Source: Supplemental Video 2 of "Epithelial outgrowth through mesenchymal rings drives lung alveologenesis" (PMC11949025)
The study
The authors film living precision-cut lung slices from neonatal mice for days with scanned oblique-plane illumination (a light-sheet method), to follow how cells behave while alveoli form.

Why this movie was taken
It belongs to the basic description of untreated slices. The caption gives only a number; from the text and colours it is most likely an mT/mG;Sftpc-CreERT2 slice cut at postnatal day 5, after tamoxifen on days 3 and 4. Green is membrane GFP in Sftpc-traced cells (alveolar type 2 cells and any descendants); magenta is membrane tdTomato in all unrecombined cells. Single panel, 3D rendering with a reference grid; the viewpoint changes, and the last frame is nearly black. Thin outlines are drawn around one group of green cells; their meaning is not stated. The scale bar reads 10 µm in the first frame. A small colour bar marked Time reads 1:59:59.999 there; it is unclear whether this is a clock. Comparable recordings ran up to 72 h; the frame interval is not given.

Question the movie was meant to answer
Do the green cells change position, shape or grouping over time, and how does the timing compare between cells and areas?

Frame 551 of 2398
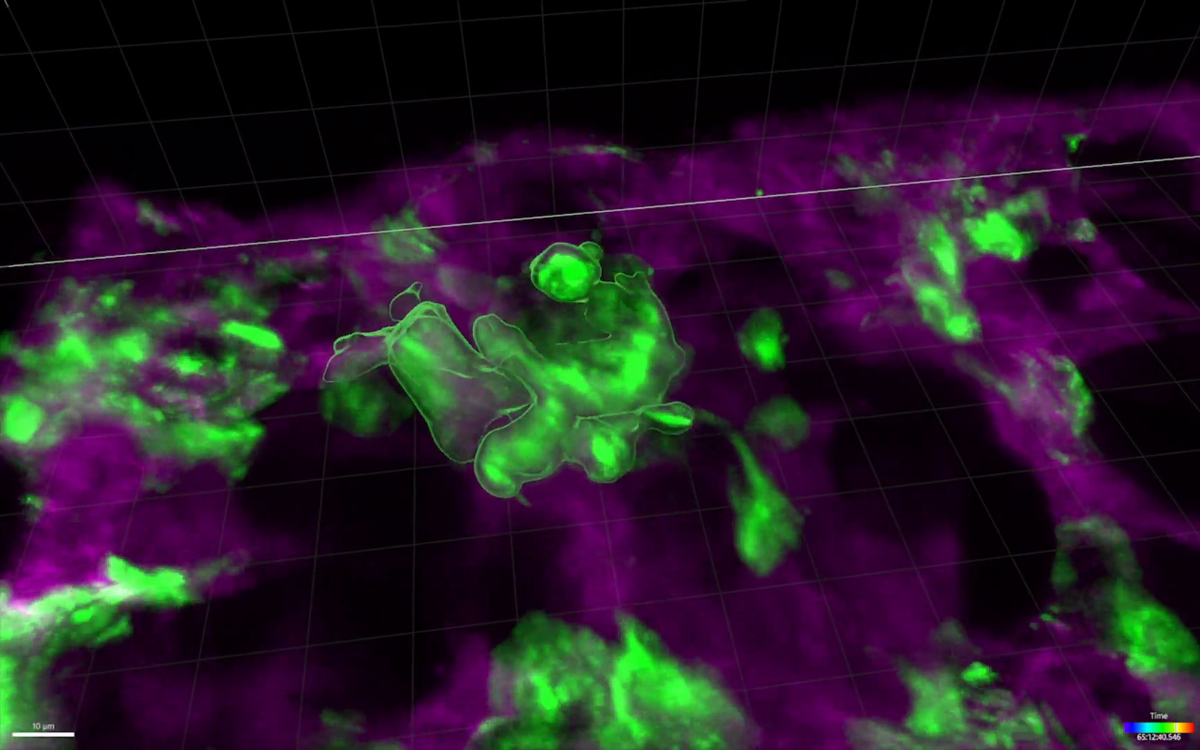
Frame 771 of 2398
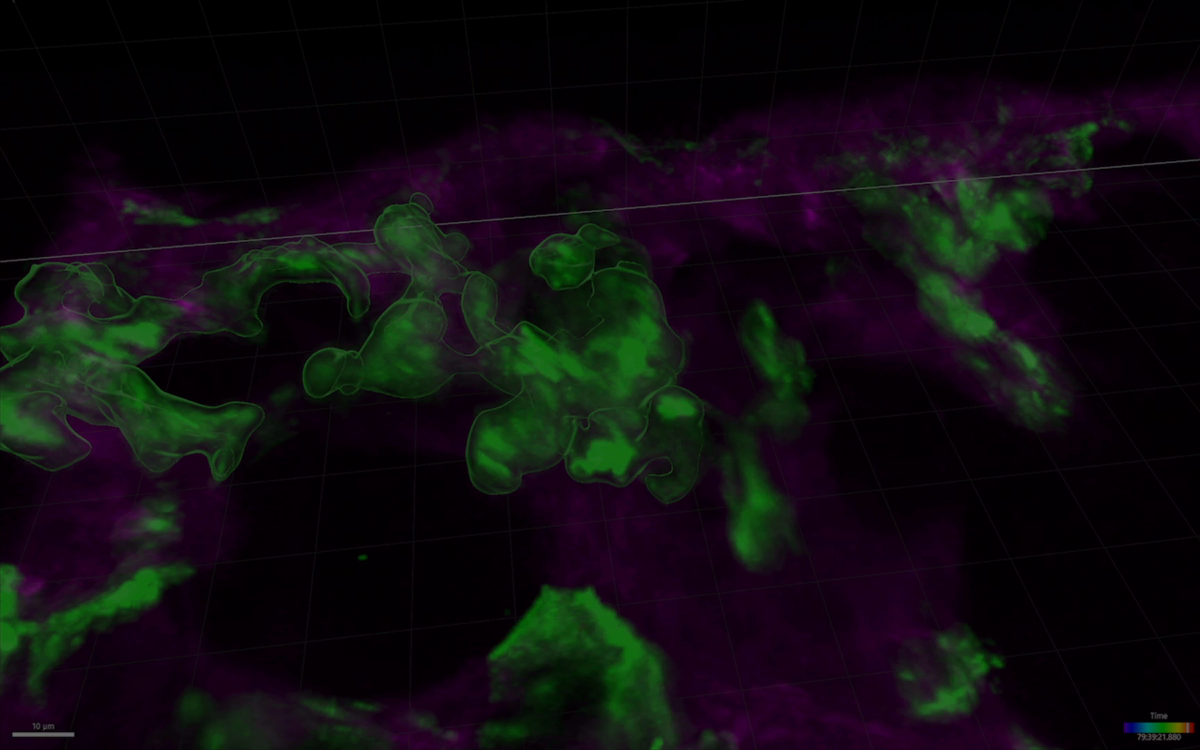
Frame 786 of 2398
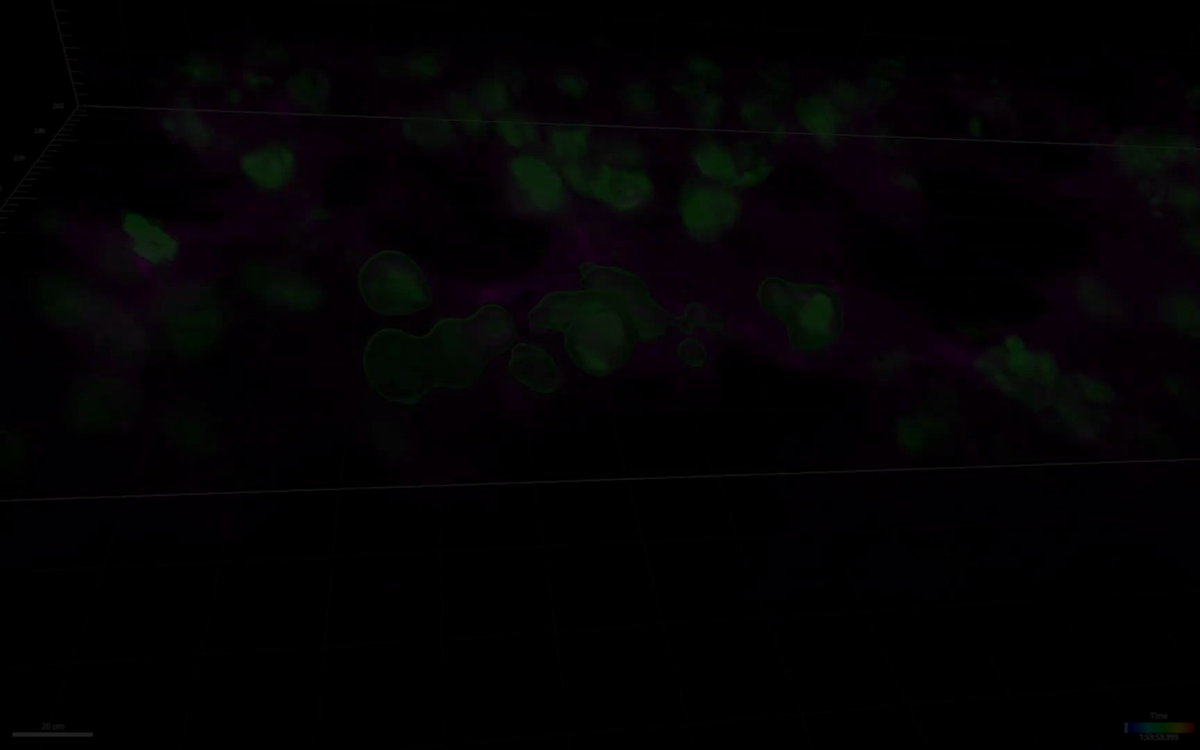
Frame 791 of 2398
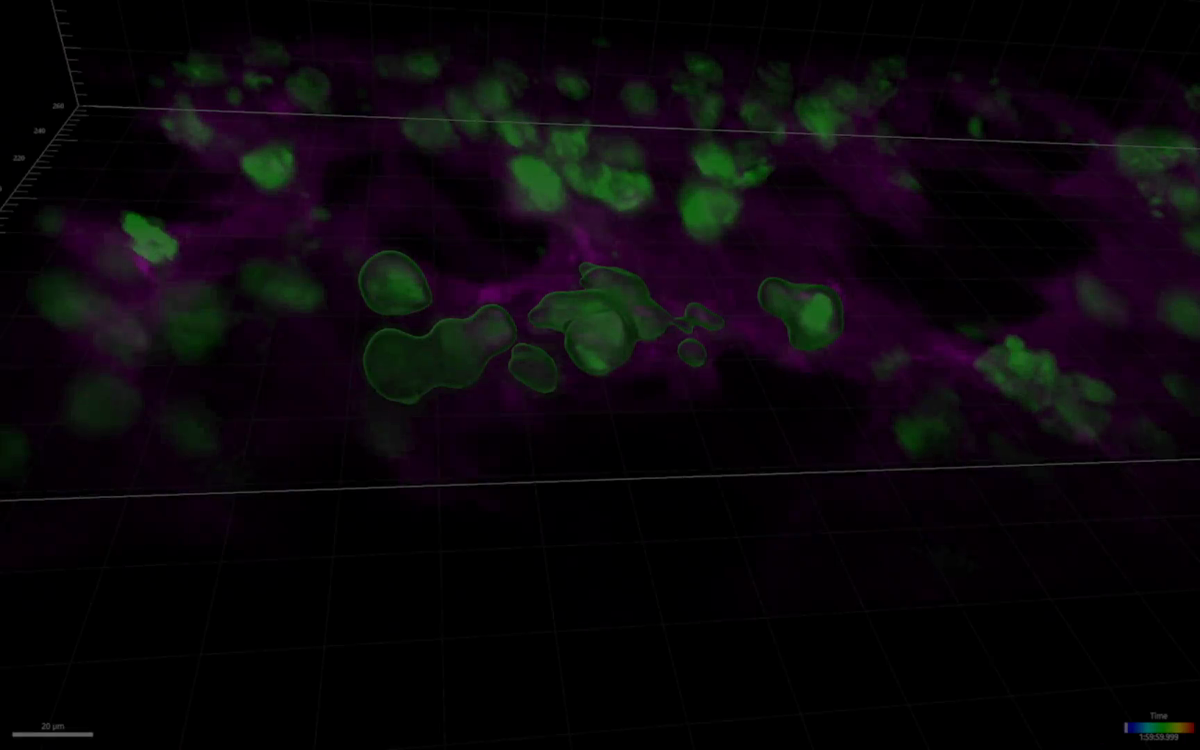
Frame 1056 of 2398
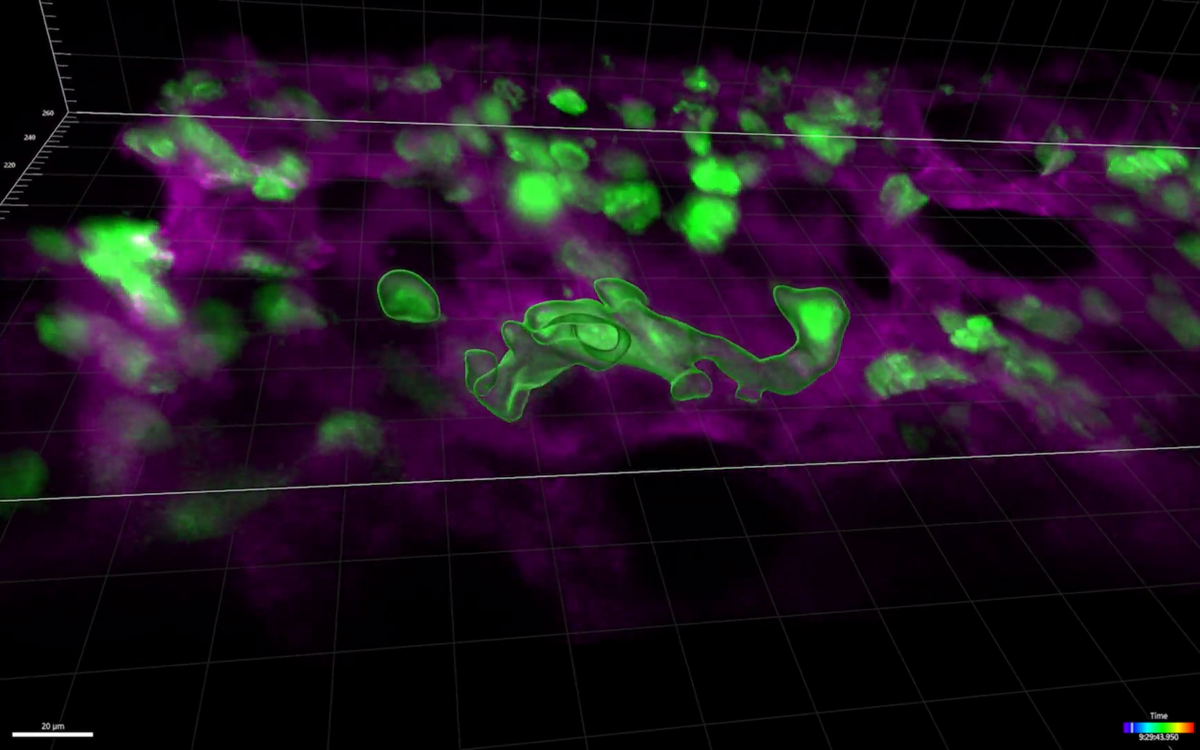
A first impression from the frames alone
Several traced groups independently become cups or arches around GFP-poor pockets. Seen: the clip 1 group forms a bright rim around a dim, bowl-like interior (480-753); a neighbouring patch arches over a label-free space (616-753); the clip 2 dome opens into an arch around a gap (1438-1574). The clip 3 arc is another view of that last structure, so it is not a fourth example. Inference: traced epithelium may be bending around small lumens or wrapping capillary or mesenchymal cores. Chance curvature, or cells lining existing airspaces, could also explain it.

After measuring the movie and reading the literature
Lung cells curve around three different gaps
In one living newborn-mouse lung slice, three groups of traced lining cells end up curved around dim spaces, but one of the three is doubtful, and the source paper already describes such cells ballooning outward to form new air sacs.

As alveoli form, round type 2 cells cluster, spread and flatten into the thin lining of airspaces. The first reader saw three traced groups become cups or arches around GFP-poor pockets, and suggested epithelium bending around lumens or wrapping tissue cores. The deciding tests, sections and a lumen or vessel dye, cannot be run on rendered video, so pocket content and cause remain untested.

What is seen is 3 structures in 1 field of 1 slice, and they differ.

The clip 1 cup is the clearest. By 39 h two arms flank a space with almost no GFP; by 64 h they form a bright rim (medians 111-176), with 60 inside. Interior GFP rises from 1 to 80, dips to 44 and ends at 71; rim boxes vary widely. The site was already dim in magenta. Spreading around a small existing space, with a thin floor, is my inference.

The arch arises late. The area dark in both channels goes from 43 px at about 72 h to 5,460 of 7,200 at 79.7 h, while 3 of 4 control sites hold their magenta. A smaller dark patch, 434 px, had been there at 52 h and closed. Airspace enlargement and late retraction both fit. The same patch in video 1, apparently the same slice, ends around dark holes.

The clip 2 gap is weak: 0 px at 77.9 h, 29 at 78.6 h, 332 at 79.7 h, and then the image is held. Its magenta, 60, matches neighbouring tissue, and from above the dome has no visible hole. It may straddle tissue or be a projection effect.

So 'several independent cups' narrows to 2 of 3, with no independent slice. Much of the cited duration is a held last image. Loss of roundness is field-wide, but small concavities are not preferentially dark; a control shows that this test finds the arch only with larger closing radii. Video 5 renders green sheets lining concave walls, which favours lining over wrapping.

The paper states the general result: Figure 3C-E shows these three areas as ballooning outgrowth, the text says this creates a new lumen, and Figure 7D draws it. Figures 6, S2 and S3 show related spreading in other slices without naming cups. Akram 2019 described clustering and hollowing; Warburton 2021 proposed bubble-like extrusion. What remains is pocket-by-pocket timing, chiefly a caution: a real but expected result of airspace lining, with one example doubtful.

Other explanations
(1) Active bending that creates a new lumen: about 15%, for the cup only. For: gradual rim growth. Against: magenta was dim there beforehand. Curvature and force untested. 
(2) Wrapping of a capillary or mesenchymal core: 5-10%, 1 of 3 structures (dome gap, magenta 60). Against: tissue behind gives the same signal; no vessel marker. 
(3) Projection, surface outline or late movement: about 65% for the dome gap, about 20% for the cup. For the gap: 0 to 332 px in two steps, no hole from above. 
(4) Late tearing or retraction clearing the space under the arch: about 30%. For: the change is confined to the last ~7 h of culture, and an earlier small dark patch had closed. Against: 3 of 4 control sites keep their magenta. Tissue integrity untested. The percentages refer to different structures and do not sum to 100.

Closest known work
PMC11949025 (source, opened): the same three areas; ballooning to form a lumen is its central claim. Left over: only the pocket-by-pocket timing and content. 
PMC6414680, Akram 2019 (passages opened): nearest other paper. Live slices at P3-P4; clustering, hollowing and extension, hollows encircled by EpCAM-positive cells growing over 14 h. Same: epithelium around opening spaces. Differs: antibody label, widefield, shorter. 
PMC8239290, Warburton 2021 (passages opened): thin epithelium popping out through rings like bubbles; a hypothesis article. 
PMC7217702 (abstract seen in search, not opened): epithelial folds and cell shape changes.

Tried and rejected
Pocket darkness test: GFP concavities were less often dark than the band beside GFP. Positive control run afterwards: the small closing radius used (14 px) finds only 295 px of the arch pocket with 0.29 dark; radius 30 gives 0.50 and 45 gives 0.83, against 0.08-0.19 for all pockets. So the test sees the arch but undercounts large pockets, and the negative field result is limited to small concavities. 
Cup pocket by the same test: dark fraction 0.24-0.27 at frame 549, 0.35-0.40 at the end; only partly dark. 
Solidity as a drug contrast: control 0.91 to 0.81, CHIR 0.80 to 0.86, XAV 0.86 to 0.91; zoom, exposure and duration differ, so not used as proof. 
First gap boxes for clip 2 fell on the dome and were replaced by a mask. The claim in my first draft of a smooth gain in the cup and a steady loss under the arch is withdrawn.

